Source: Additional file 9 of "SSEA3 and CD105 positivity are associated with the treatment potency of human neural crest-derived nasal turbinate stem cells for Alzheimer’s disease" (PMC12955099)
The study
The authors test human nasal turbinate stem cells (NTSCs) from different donors as a treatment for Alzheimer's disease (AD), in AD model mice and in human cerebral organoids grown from induced pluripotent stem cells of AD patients and non-AD controls.

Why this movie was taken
It is one of six raw recordings comparing control and AD organoids, each either mock-treated or cocultured with one of two NTSC preparations. This one is a non-AD control organoid (NAC-CO; which of the two control lines is not stated) cocultured for 5–6 days with NTSCs-H, the donor cells with the highest percentage of SSEA3+/CD105+ cells. The NTSCs were in the upper chamber of a Transwell, the organoids in the lower. Green is Fluo-4, a dye that brightens when intracellular calcium rises. Confocal microscope, live at 37 °C; 60 frames, single panel. Frame interval and scale are not given.

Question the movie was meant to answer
Does calcium signal in this treated control organoid change over time, and if so where, how often and how strongly?

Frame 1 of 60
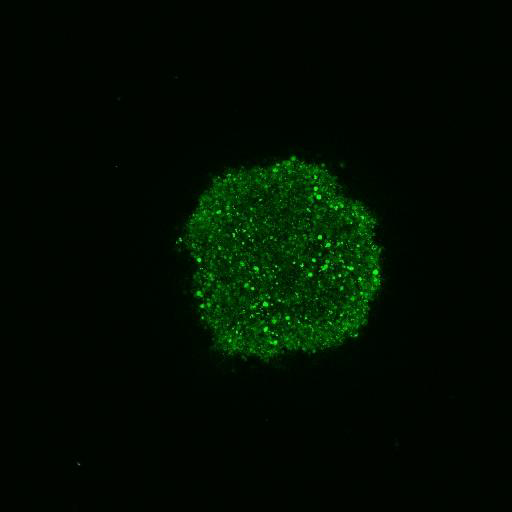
This cerebral organoid is a ball of human neural tissue, in which stem-cell-derived progenitors normally give rise to neurons and, later, glia; Fluo-4 marks calcium in all of them without telling them apart. Resting cells keep cytosolic calcium very low by pumping it out of the cell and into the endoplasmic reticulum. When a neuron fires, voltage-gated channels and glutamate receptors let calcium in, giving a fast rise and a slower decay, whereas progenitors and astrocytes usually make slower rises by releasing stored calcium. The NTSCs were kept across a Transwell membrane, so any influence on this non-AD tissue should have come through secreted factors, including vesicles small enough to pass the pores. The recording asks whether its cells now signal, and whether they do so singly or together.

At this moment most of the tissue holds a dim, fairly even Fluo-4 signal, while a few dozen scattered round cell bodies stand out, with a loose group in one half and others near the rim. These cells may be caught mid-transient, but steadily high calcium in stressed or dying cells, or heavier dye loading, would look the same in one frame. The slightly dimmer interior probably reflects poorer dye and light penetration rather than quieter cells. Only change over time can separate these.

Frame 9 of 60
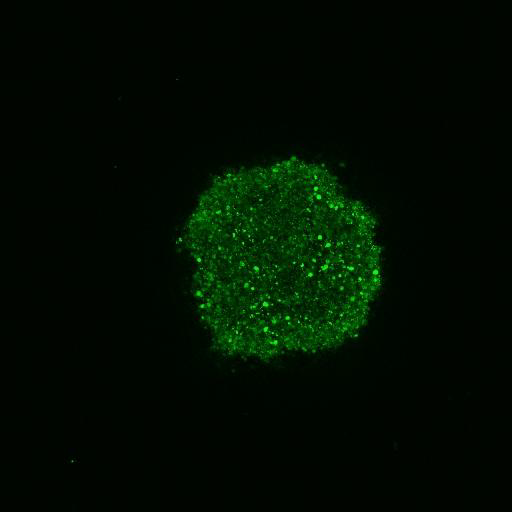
The organoid shows no shared calcium event over these nine frames: no wave crosses the tissue, no group of cells brightens together, and almost all the Fluo-4-bright cell bodies keep their level. A few single cells do change, each on its own. Near the rim, a bright cell climbs steadily from about frame 5 and is a fifth brighter by frame 9, as expected if calcium enters or leaves its stores slightly faster than pumps remove it. A fainter cell between the rim and the loose group loses over half of its extra signal, and one of the bright cells in the loose group has just begun to drop at frame 9. All three changes exceed the flicker between frames.

The persistence of the others weakens the idea that the bright cells were caught mid-spike. They more likely hold a sustained high calcium level, as stressed or dying cells do when pumps fail to clear it, or simply carry more dye. The slow rise looks more like a progenitor, a glial cell or an injured cell than a firing neuron, but the frame interval is unknown. In brain slices, Fluo-4 signals from evoked neuronal firing reached only 1–3% (PMC11727817), so a quiet background does not mean silent neurons.

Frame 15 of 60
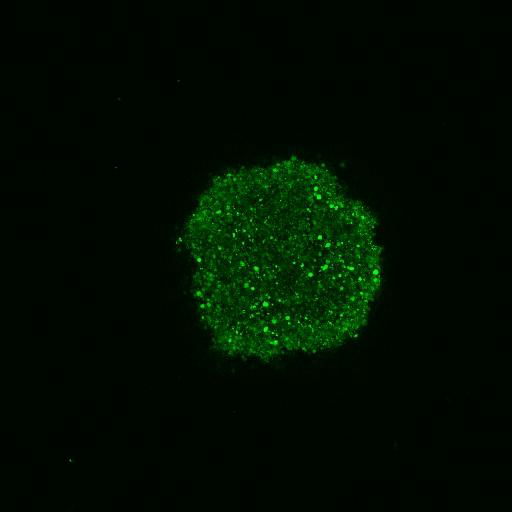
One bright cell in the loose group suddenly loses its Fluo-4 signal. It had held steady until frame 8, then collapses within about two frames, and from frame 11 it sits at the level of the dim tissue, with only a small faint remnant. The other bright cells of the group keep their places and brightness, so bleaching or a focus shift of the whole tissue is an unlikely cause. The fainter cell that was already fading finishes its decline, while the rising cell near the rim climbs a little further and levels off about a quarter above its starting brightness.

Pumps clearing calcium usually give a fall that slows as it proceeds. A long hold followed by an abrupt, nearly complete loss fits a membrane giving way and releasing the dye at least as well, and a cell shifting out of the optical plane remains possible. The rising cell neither spikes nor falls back, so it has moved to a new, higher calcium level, unless it has drifted into better focus. No wave or shared brightening appears; neighbouring cells go in opposite directions or stay level, so each is changing by itself.

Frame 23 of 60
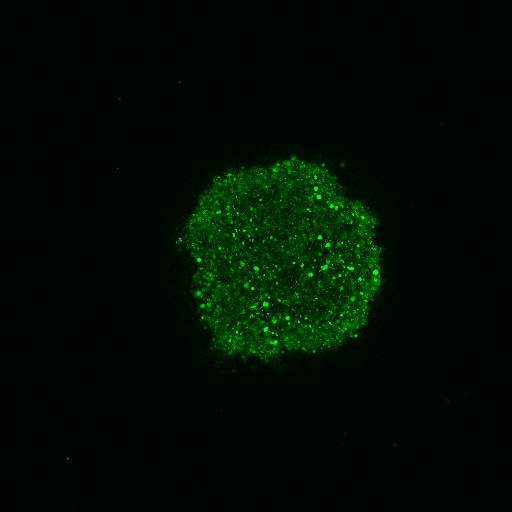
Single cells now make brief calcium rises, though the organoid as a whole stays level. In the dim interior, on the side away from the loose group, a small spot switches on at about frame 18, brightens by roughly two thirds and holds a plateau, still raised at frame 23. At the rim, beside one of the brightest cells, a dimmer cell rises by about a quarter from frame 16, peaks near frames 18–19 and is almost back to its starting level by frame 23. This is a complete rise and fall, the expected shape of calcium entering or leaving the stores and then being pumped away. Another cell near the rim begins a smaller rise around frame 22.

These events stay where they start. The very bright cell touching the active rim cell does not respond, and no wave or shared brightening appears. Radial glia can spread calcium waves through gap junctions and ATP receptors (PMC8706707), but nothing like that shows here. The persistently bright cells are not the ones spiking, which favours sustained high calcium or heavy dye loading in them. The active cells cannot be typed: progenitors, glia or neurons could all give an isolated transient, and the small spot's abrupt start could also be a piece of tissue moving into the optical plane.

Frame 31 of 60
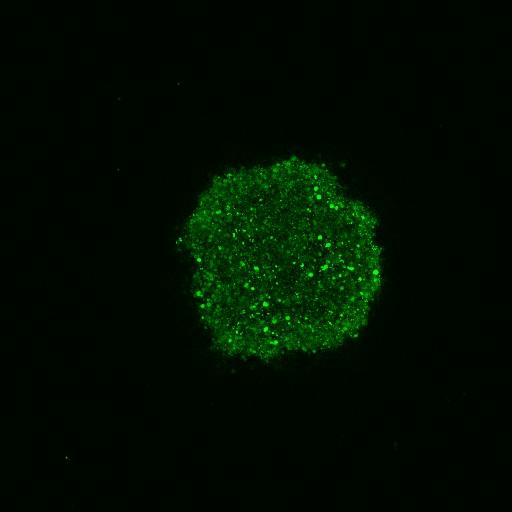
The small active spot in the interior now completes its calcium event: it holds until frame 23, falls over the next three frames and is back at the surrounding level by frame 26. Its rise, plateau of about six frames and return make it one of the clearest single transients so far, and it does not repeat by frame 31. Other cells act at different times. A small spot beside the loose group steps up by about a third at frame 24 and is still raised at frame 31, a third spot in the interior begins to rise near frame 29, and the cell near the rim that began rising at frame 22 stays up.

These events are weak and scattered, and their neighbours do not follow, so they look like local calcium release or entry and not network firing. One bright rim cell is meanwhile losing signal gradually and has given up more than a third of its excess over the tissue since the start. Its slow decline could be clearance of a long calcium elevation, dye loss or a slow shift in depth. Most bright cells hold their level, and Fluo-4 is not ratiometric, so they could have high calcium or simply more dye. This movie alone cannot tie any of this to the NTSC coculture.

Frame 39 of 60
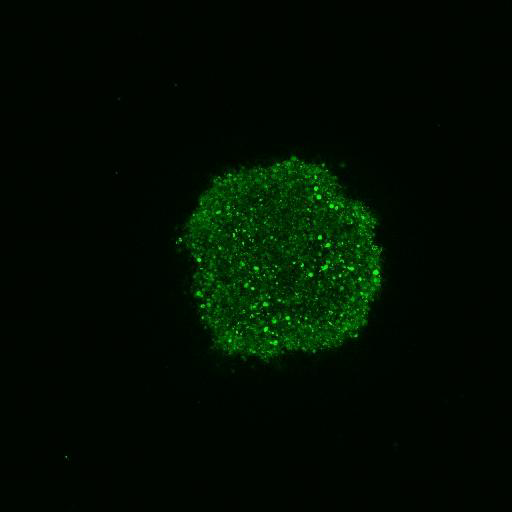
One of the brightest cells in the organoid starts to dim. This round cell, among a cluster of bright cells between the centre and the rim, has been almost level until now; from about frame 35 it falls steadily, and by frame 39 it has lost about a fifth of its excess over the tissue. Nearby bright cells do not dim with it, so bleaching does not explain it.

Smaller calcium events come and go elsewhere. A cell near the rim that has been raised since frame 22 reaches its peak around frames 34–36, about a third above its earlier level, and starts down. The weak spots that rose around frames 24 and 29 are back to baseline by frame 39, which fits pumps restoring resting calcium after a local rise. Another cell near the rim begins to climb at about frame 36, and the slowly fading rim cell continues down.

The events last from several to over fifteen frames, begin at different times and do not spread to the cells alongside. If the frames are a second or so apart, that would suit progenitors or glia better than single neuronal spikes, but the interval is not known. Most cells hold a stable calcium balance.

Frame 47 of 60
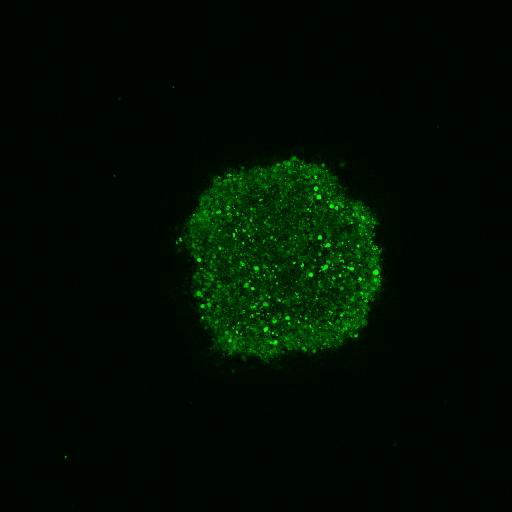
The bright cell in the cluster between the centre and the rim keeps losing Fluo-4 signal. Its fall is steady across the whole interval, with no sudden step, and by frame 47 it holds roughly 60% of its original excess over the tissue. The bright cells around it stay within a few per cent of their own levels and keep their positions, so bleaching or a whole-tissue focus shift would not explain it.

The cell had stayed bright for more than thirty frames, so this is probably not the decay of a single neuronal spike, unless the frames are very closely spaced. It may be pumping down a long calcium elevation, losing dye slowly through a leaky membrane, or sinking out of the optical plane. Its gradual course differs from the abrupt collapse of the loose-group cell near frame 10, so the two losses need not share a cause.

Other cells gain signal at the same time. A cell near the rim climbs by about a quarter and levels off at its new height, a second one finishes its earlier transient and returns to baseline by about frame 45, and a third, right at the rim, begins to rise at frames 46–47. These cells lie apart, and no wave or shared brightening appears.

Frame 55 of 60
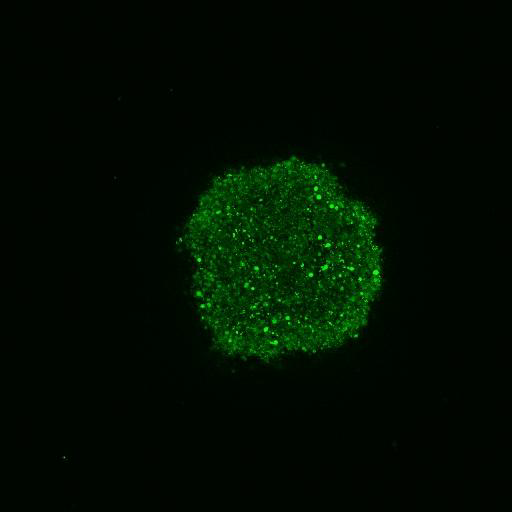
A cell at the rim completes most of a calcium transient. It started up near frame 46, peaks around frames 50–51 about a third above its previous level, and by frame 55 has lost most of that gain. The rise takes some four or five frames and the fall is slightly slower, as when calcium enters or leaves the stores and is then pumped away. Neighbouring tissue does not brighten with it. Elsewhere, a dim cell just inside the rim steps up by about a fifth near frames 49–51 and stays there through frame 55.

The long-bright cell in the cluster keeps dimming but has not vanished: at frame 55 it is still visible, with a bit under half of its original excess over the tissue. The fall runs in one direction, with neighbouring bright cells holding their places and levels. Slow clearance of a long calcium elevation, gradual dye leak and a small movement out of the optical plane all remain possible, and the lack of recovery gives no support for repeated spiking.

So the organoid has occasional single-cell calcium events against a steady background. No wave or shared brightening appears, and network firing remains undetected at this sampling.

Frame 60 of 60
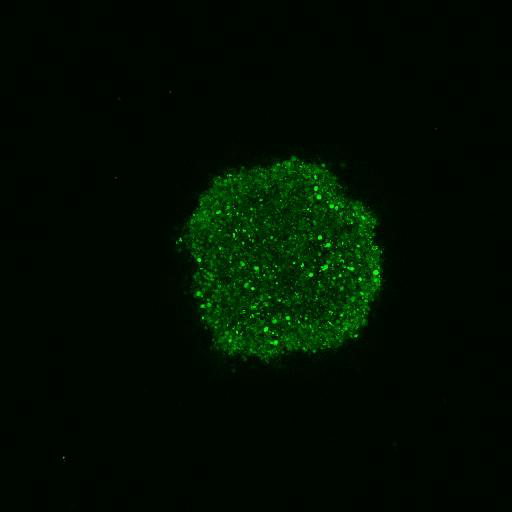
The organoid ends the recording with its calcium close to steady. From frame 55 to 60 no cell makes a new rise or fall that clearly exceeds the flicker, no wave crosses the tissue, and the bright cells in the loose group and along the rim keep their places and levels. The rim cell that was active around frame 50 settles back to its earlier level, completing its transient. The long-bright cell in the cluster drifts slightly lower and still holds about a third of its original excess over the tissue, without recovering.

Over all 60 frames, the visible activity belonged to single cells: a few isolated transients, each made once; a few lasting gains; and several one-way losses, one abrupt and the others slow. The transients show that some cells in this tissue can raise calcium and restore it. No cell clearly repeated its event, so no oscillation appeared at this sampling. The persistently bright cells probably hold high calcium or extra dye. Neuronal firing that gives small or brief signals could escape detection, and one organoid cannot show whether this sparse activity owes anything to NTSC-secreted factors.

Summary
Cells in this human cerebral organoid keep resting calcium low by pumping it out and into the endoplasmic reticulum; channel opening or store release raises it, and Fluo-4 brightens. Over 60 frames (interval unknown), the tissue as a whole held its signal within about 1%, and most bright cells stayed bright in the same places, with a median of 96% of their excess over the tissue left at the end. They probably hold sustained high calcium or extra dye.

Against this background, single cells changed. A bright cell in the loose group collapsed to the tissue's level between frames 8 and 11. A cell near the rim gained signal from frame 5 and kept it. One of the brightest cells dimmed slowly from about frame 35 to the end, keeping about a third of its excess. A few cells made a complete rise and fall: an interior spot at frames 18–25, a rim cell at frames 16–22, another near the rim at about frames 22–45, and another rim cell at about frames 46–56. No wave or shared brightening appeared.

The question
Yes, calcium signal changes over time, but only in scattered single cells. Where: the clearest transients were one in the interior and three at or near the rim, with weaker ones elsewhere in the interior. How often: about four clear rise-and-fall events in 60 frames, each cell once, so there is no oscillation frequency to report and no rate per minute without the interval. How strongly: peaks of about a quarter to two thirds above each cell's own level. Of 97 bright cells at the start, five lost more than 60% of their excess; a few other cells made lasting gains. Cells did not change together more than chance would give. Brief or small neuronal signals could be missed: in brain slices, evoked neuronal firing changed Fluo-4 by only 1–3% (PMC11727817).

In the paper's mock-treated control organoid, a group of cells at one edge brightened one after another within about five frames, which did not happen here. With one organoid each, this does not isolate an effect of NTSCs-H.

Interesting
First, cells lost signal in two ways: one abruptly within about two frames, one steadily over some 25. The abrupt loss may be a membrane failing and releasing dye; the slow one may be clearance of a long calcium elevation, slow leak or a shift in depth. I am confident of the losses, not their causes. Z-stacks with a membrane-integrity dye and a calcium-insensitive dye would separate these.

Second, the transients were isolated and lasted about six to twenty-odd frames. They could be store release in progenitors or glia, or slow calcium entry in neurons; for the small interior spot, movement into the optical plane is also possible. Recording at a known, faster rate, then blocking action potentials or store release, would test this.

Third, active cells did not recruit neighbours, and nearly all the brightest cells neither spiked nor faded. Those may be stressed, heavily loaded or poorly coupled. Ratiometric calcium imaging, later staining for cell type and death, and glutamate or potassium stimulation would show whether they and the dim cells can respond.

